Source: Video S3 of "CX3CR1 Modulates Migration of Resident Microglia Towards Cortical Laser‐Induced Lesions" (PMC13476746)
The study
The authors make a small laser lesion in the cortex of living, briefly anaesthetised mice, image microglia repeatedly through a cranial window by two-photon microscopy for up to 72 h, and test what the fractalkine receptor CX3CR1 does in their response.

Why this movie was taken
It follows individual microglia in vivo and then finds the same cells again in fixed slices. Microglia express GFP from the Cx3cr1 locus (Cx3cr1-gfp mice; whether this animal is heterozygous or homozygous is not stated). In vivo images are shown in grey, taken about every 4-6 h, with the hours printed in the frame. EdU, which is incorporated into newly made DNA, was injected every 12 h during imaging. The movie opens with a single in vivo panel; the last frame has four panels: in vivo at 72 h (top left, grey), GFP after fixation (top right, green, 'postfix'), EdU (bottom left, red) and merge (bottom right). Coloured arrowheads mark individual microglia. The lesion is not marked in the frames checked. Scale bar 25 µm.

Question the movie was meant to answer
What do the marked microglia do over the days after the lesion, and which of them, if any, carry EdU in the fixed tissue?

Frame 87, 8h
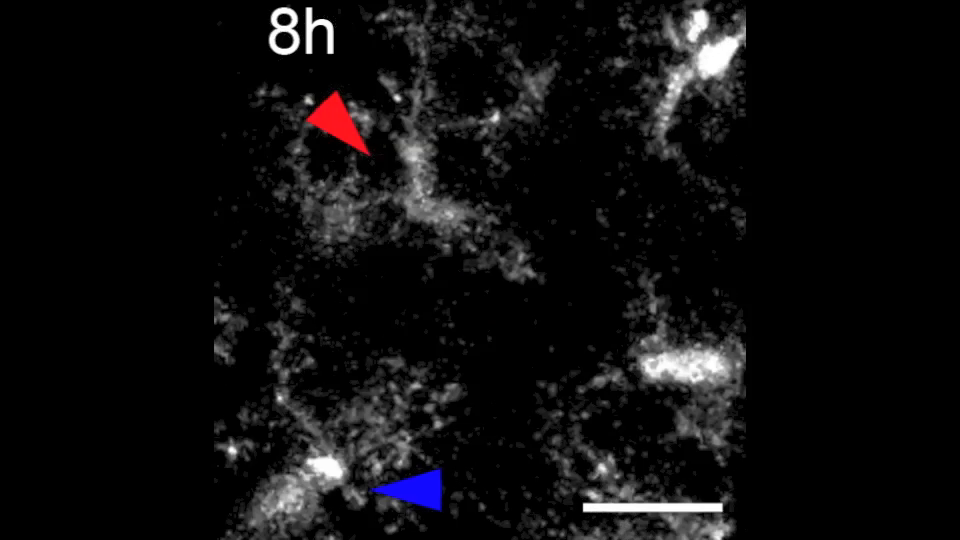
Microglia, the brain's resident immune cells, are being followed here in living cortex. Each normally holds its own territory, keeping its soma fairly still while fine, motile processes sample the surrounding neurons, vessels and glia. GFP made from the Cx3cr1 locus fills their cytoplasm; neurons and astrocytes are present but unlabelled, so the dark areas are not empty tissue. In other lesion studies, microglia send processes toward damage within minutes, driven largely by ATP released from injured cells, while soma migration and division follow over hours to days. Neuronal fractalkine signals through CX3CR1, the receptor under study. The repeated imaging will show whether cells stay, move or divide, and EdU will report which made DNA during the labelling period.

One marked microglia has probably moved already. At 0 h it is a small, dim soma; at 8 h the body marked as the same cell is bent, thickly branched and roughly 30 µm away, although only two samples link the positions. The clear unmarked microglia keep their places, and at 8 h the four clearest cells lie roughly 55-65 µm from their nearest neighbours, as expected of spaced territories. The other marked cell has a compact bright soma beside a dimmer rounded mass, which could be part of the same cell or a second one at a different depth. Thick processes and stout bodies may be an early injury response, but without a pre-lesion image that is a guess. The processes show no obvious common target, and no division can be identified yet.

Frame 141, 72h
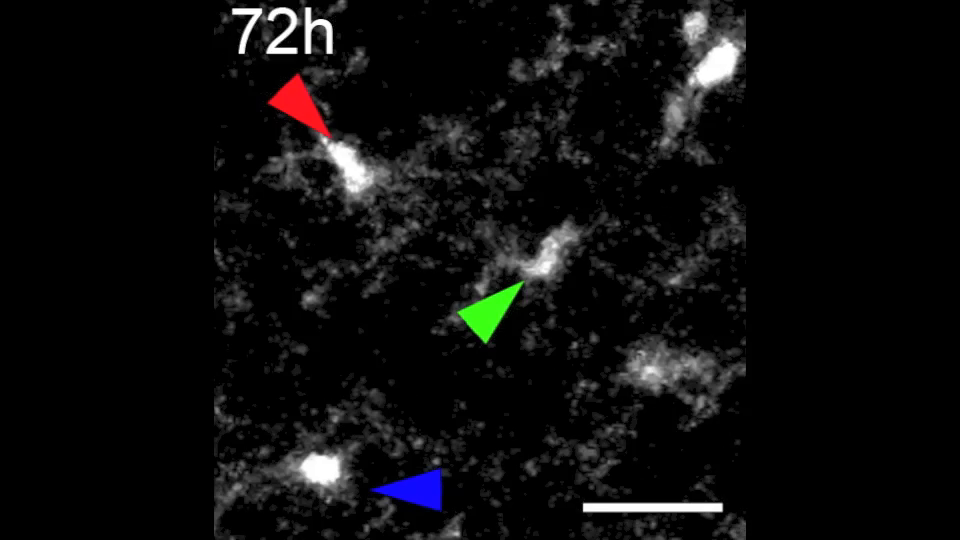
One marked microglia has probably divided between 28 h and 32 h, adding one cell to the field. At 28 h it is a single drawn-out body about 19 µm long. At 32 h a two-lobed body about 30 µm long lies in its place, turned nearly across the earlier axis, with lobe centres about 15 µm apart and a waist about 4 µm wide; each lobe is now marked as a cell. By 40 h two compact bodies lie about 28 µm apart. In repopulating mouse cortex, microglial doublets can likewise separate within 4-8 h (PMC8341987). No mitotic figure is visible, and two touching cells could look similar; EdU in both would favour a sister pair.

The presumed daughters then part unequally. One stays near the doublet, while the other moves in two bursts, about 25 µm between 32 h and 40 h and about 24 µm between 48 h and 56 h, and then holds about 39 µm from its sister to 72 h. It probably crawled by actin-driven motility, helped by contact repulsion between neighbours, and settled in the gap among established cells. Which lobe gave rise to which cell is uncertain, because the pair rearranged before 40 h.

Those neighbours kept their positions. The other marked cell retained a single soma; the dim mass beside it was absent by 16 h, so nothing indicates that it divided.

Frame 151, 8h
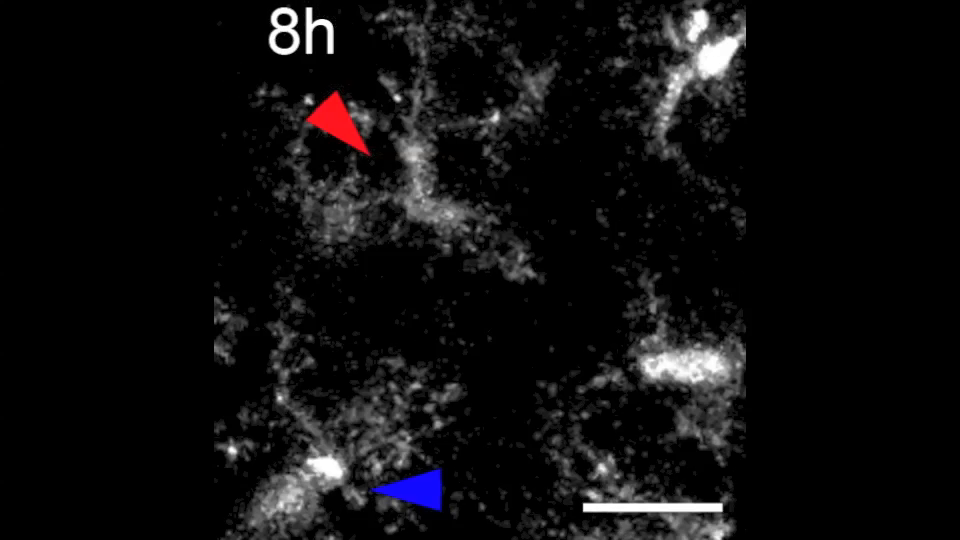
The movie has restarted, so 0 h to 8 h is the earliest interval rather than a reversal. The microglia that probably divides later first relocates. Its soma shifts roughly 30 µm between 0 h and 8 h, about 4 µm/h on average, while the unmarked neighbours stay in place. At 8 h the cell still extends a thick branch back toward its starting position, as expected if an actin-driven cell pulls its body forward and leaves a trailing process. Injury signals probably prompt the move, but with the lesion unmarked its direction cannot be interpreted, and another cell rising from a different depth remains possible.

The presumed daughter's 72 h position lies within about 15 µm of the mother's 0 h site, so division may have refilled the vacated space.

The other marked cell is one elongated body at 0 h, spanning both the later bright soma and the dim mass, so the two may belong to one cell contracting.

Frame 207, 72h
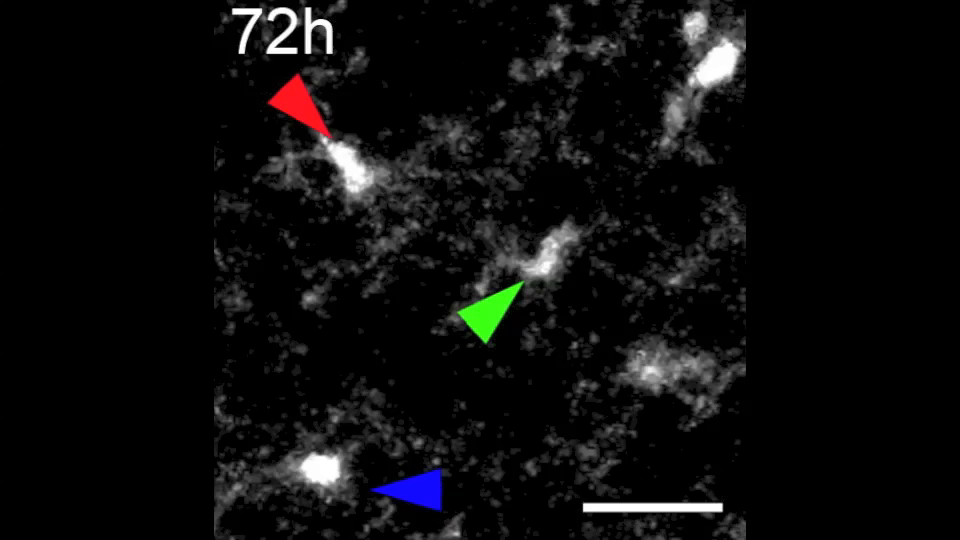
The replay separates three phases: the parent cell settles, a probable division follows, then one presumed daughter moves while the other stays. The marked microglia was still repositioning after 8 h. At 16 h a compact soma lies about 10 µm from a broad dim lobe that occupies the old body position, and by 20 h only one elongated body remains. The cell probably pulled its contents forward and withdrew its rear; around cortical microbleeds, too, a microglial process thickens and the soma then follows it (PMC6019563). The daughter that stays lies within about 3 µm of that body's centre at 72 h.

The travelling daughter alternates between moving and holding. Its two bursts each average about 3 µm/h, close to the 4 µm/h of the first relocation, and between them, from 40 h to 48 h, it shifts only about 2 µm. After 56 h it moves 1-4 µm per interval, as expected of a cell settling into a territory.

The joined pair at 32 h favours division, because the extra microglia emerges at the site of the single one rather than arriving separately. The 16 h lobe could still be a second, overlapping cell, and a rounded body at the field edge, nearly 40 µm from the other marked microglia, is clear at 56 h but gone by 72 h, so somata do enter and leave the imaged volume. EdU remains the needed test.

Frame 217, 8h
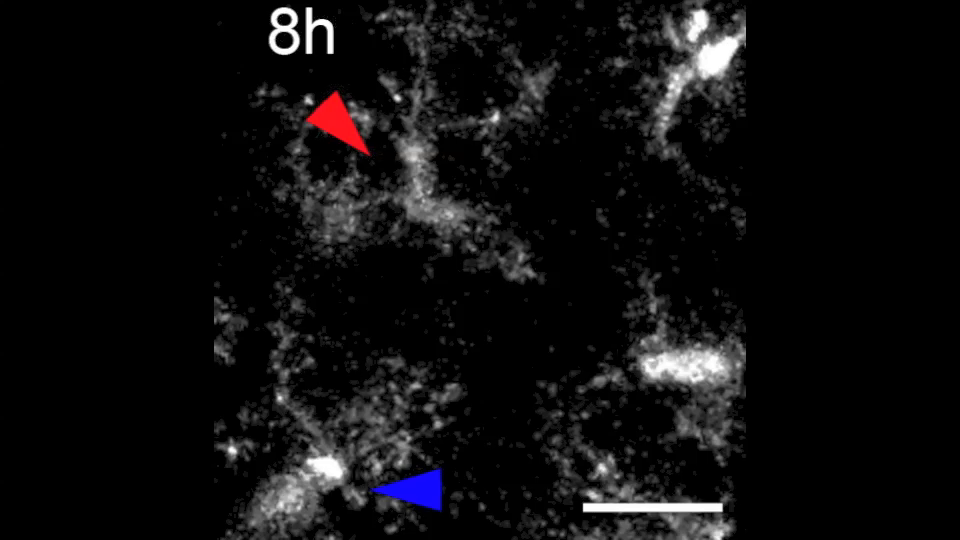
The replay shows the same 0-8 h interval again, but it weakens the case that one microglia moved 30 µm. At 0 h the marked cell is a small, dim soma with thin processes, and by 8 h the body assigned to it is about 20 µm long, bent and heavily branched. Two other faint cells or cell parts lie as close or closer to that body: one about 21 µm to its side, the other about 25 µm away and no longer distinct at 8 h.

The side one probably persists at 8 h as a dim patch joined to the bent body by a thin strand. It lies only about 10 µm from where the marked soma settles by 72 h. An overlapping neighbour could therefore account for the apparent jump and for the 16 h lobe. It explains the joined pair at 32 h less easily, because it would have to stay hidden against the marked cell from 20 h to 28 h, when only one body is distinct.

The microglia beside the field edge stay put but look brighter and more branched. Better focus or a change in imaging depth could explain that as well as activation.

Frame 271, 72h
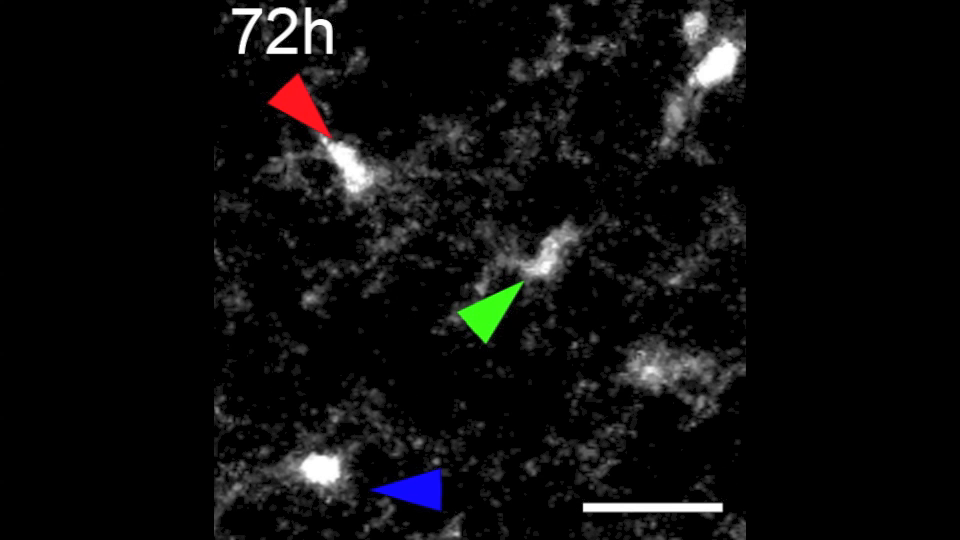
The marked microglia first relocates along its own branch, then holds as one elongated body, then probably divides. At 12 h a thick, continuous strand joins its bent body to the neighbouring patch, and by 20 h one body lies near the inner end of that strand, roughly 10 µm away. This favours a single cell pulling its contents along an existing process over the overlapping neighbour I proposed, though two touching cells remain possible.

The body stays about 18-19 µm long from 20 h to 28 h, with no clear growth, and then becomes a two-lobed body of about 30 µm by 32 h, so the visible change is abrupt at this sampling. In repopulating cortex, soma enlargement and elongation preceded 91% of tracked microglial divisions, and processes were usually kept (PMC8341987). The long body before 32 h fits that pattern, as do branches on the cell at 28 h and on the daughter that stays at 40 h. That daughter is then only about 12 µm long. At 56 h the other is stretched along its direction of travel, a polarised, migrating shape.

The other marked microglia needs a correction: at 12 h its brightest body lies where the dim mass was, about 10 µm away, and by 16 h a compact soma is back. Its soma may have shuttled, or imaging depth shifted; division is not shown.

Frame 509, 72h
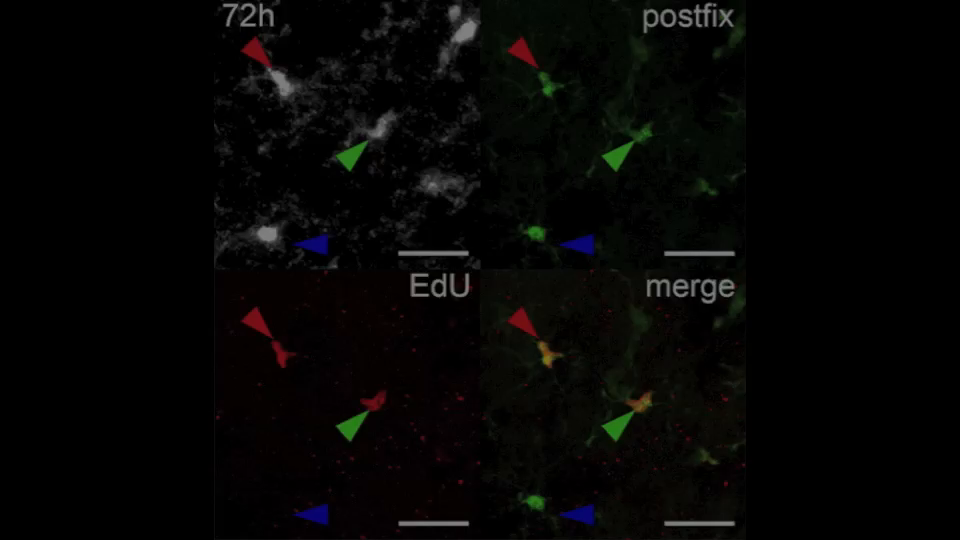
The two presumed sister microglia both made new DNA during the labelling period, which strongly supports division of the relocating cell between 28 h and 32 h. In the fixed slice they lie about 38 µm apart, as in vivo at 72 h, and both carry strong EdU across the soma. The third marked microglia is at least as bright in GFP but lacks EdU, so GFP bleed-through cannot explain the signal. One S phase in the parent would label both daughters, probably in the hours before the two-lobed body appeared. EdU does not date that S phase or prove kinship, so two independently cycling cells remain possible, but the joined pair at 32 h makes this less likely.

The negative cell probably did not pass through S phase, making its shifting dim mass more likely soma movement or a change of imaging depth. An overlapping neighbour as the source of the extra cell is now weaker still. Fine processes around the EdU-positive bodies suggest that cells can retain or rebuild surveying arbors after dividing.

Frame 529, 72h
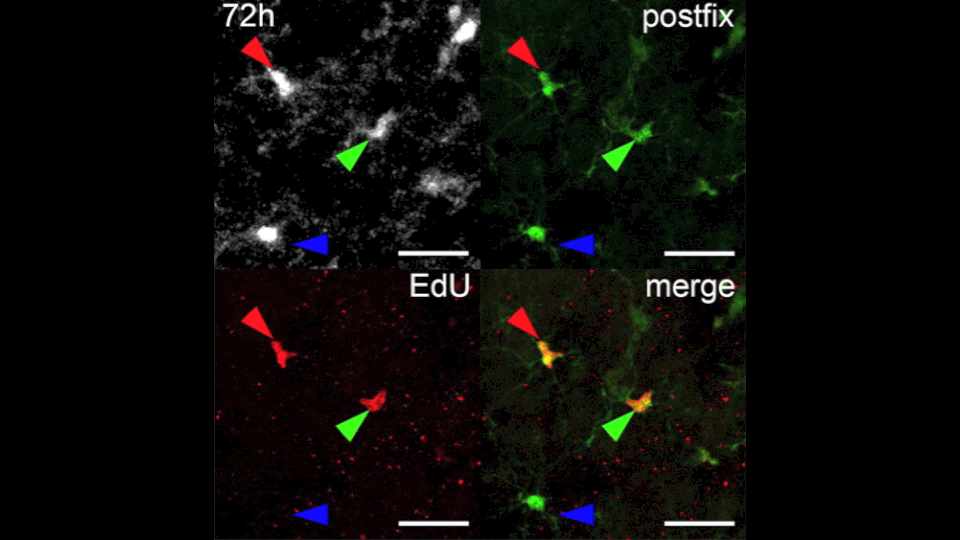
The microglia show no new behaviour: this is the same 72 h and fixed-tissue comparison, now at full brightness, so the probable lineage stands. The two presumed sisters carry strong EdU, while the third marked microglia and the unmarked ones in view show no comparable label, so DNA synthesis was selective rather than a response of every microglia nearby.

The EdU signal calls for one caution. It should lie in the nucleus, yet here it follows the angular soma and its short stubs over about 10 µm. Irregular nuclei, signal spread or image processing could explain that; engulfed EdU-labelled debris is possible but less likely, given two similar cells where division was inferred. The scattered specks elsewhere are probably background.

Fixation also reveals fine processes on both sisters, one reaching roughly 24 µm, and on the EdU-negative cell, which looked almost bare in vivo. The in vivo images therefore under-report the arbors, and a compact look there is weak evidence of activation.

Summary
Microglia survey the cortex from spaced territories, and after injury they can move and renew locally. Here one marked microglia, dim at 0 h and bent and branched by 8 h, probably relocated by pulling its body along an existing process, and was a single elongated body by 20 h. It stayed about 18-19 µm long to 28 h. At 32 h a two-lobed body about 30 µm long lay in its place, and by 40 h there were two separate cells about 28 µm apart, so division probably occurred between 28 h and 32 h. One presumed daughter stayed; the other moved about 25 µm in each of two bursts, paused between them and settled by about 56 h. At 72 h they lay about 38 µm apart, spaced among neighbours that had kept their places. Contact repulsion may explain that spacing, but was not tested. The third marked microglia shifted its soma or left the imaged depth briefly, but ended as one cell. Fixed tissue showed EdU in both presumed sisters and not in the third cell.

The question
One marked microglia relocates, probably divides between 28 h and 32 h, and yields a daughter that moves away; the other persists without visible division. Two of the three microglia marked at 72 h, the presumed sisters, carry EdU. The four-panel last frame answers the EdU part clearly, because the unlabelled third cell is just as GFP-bright. The division is well supported but not fully proved: a single body at 28 h, a joined pair at 32 h and EdU in both cells agree, but no mitotic figure is seen and two touching cells are not excluded. With no marked lesion, uninjured control or genotype comparison, the movie cannot show that injury caused these events or what CX3CR1 does. The study's migration movie shows microglia pointing at the lesion and crowding into it; this field shows neither, so it probably lies outside that crowded zone.

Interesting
1. One microglia divided while another about 54 µm away did not make detectable EdU-labelled DNA. Around cortical microbleeds, microglia divided mainly in a shell where migration had thinned them, and only from about 40 h (PMC6019563), so local spacing may decide who divides; division here seems earlier. Confidence is moderate for the difference and low for the cause: in mice EdU is available for only a few hours per injection, so 12 h dosing could miss an S phase. Continuous EdU with Ki67 staining across many cells, mapped against lesion distance, would test it.

2. The presumed daughter moved in bursts of about 3 µm/h and stopped near the mother's 0 h site, within about 15 µm. Division plus migration might refill vacated territory. I am confident of the burst and pause, but confidence in refilling is low, from one pair and uncertain early tracking. Sparse multicolour lineage labelling with denser imaging, or ablating single microglia to open gaps, would test it.

3. EdU follows the angular soma rather than a rounded nucleus. Irregular nuclei, signal spread, image processing or engulfed labelled debris could explain this. I am confident of the shape but not its cause. High-resolution imaging with a DNA stain and the lysosomal marker CD68 would separate them.

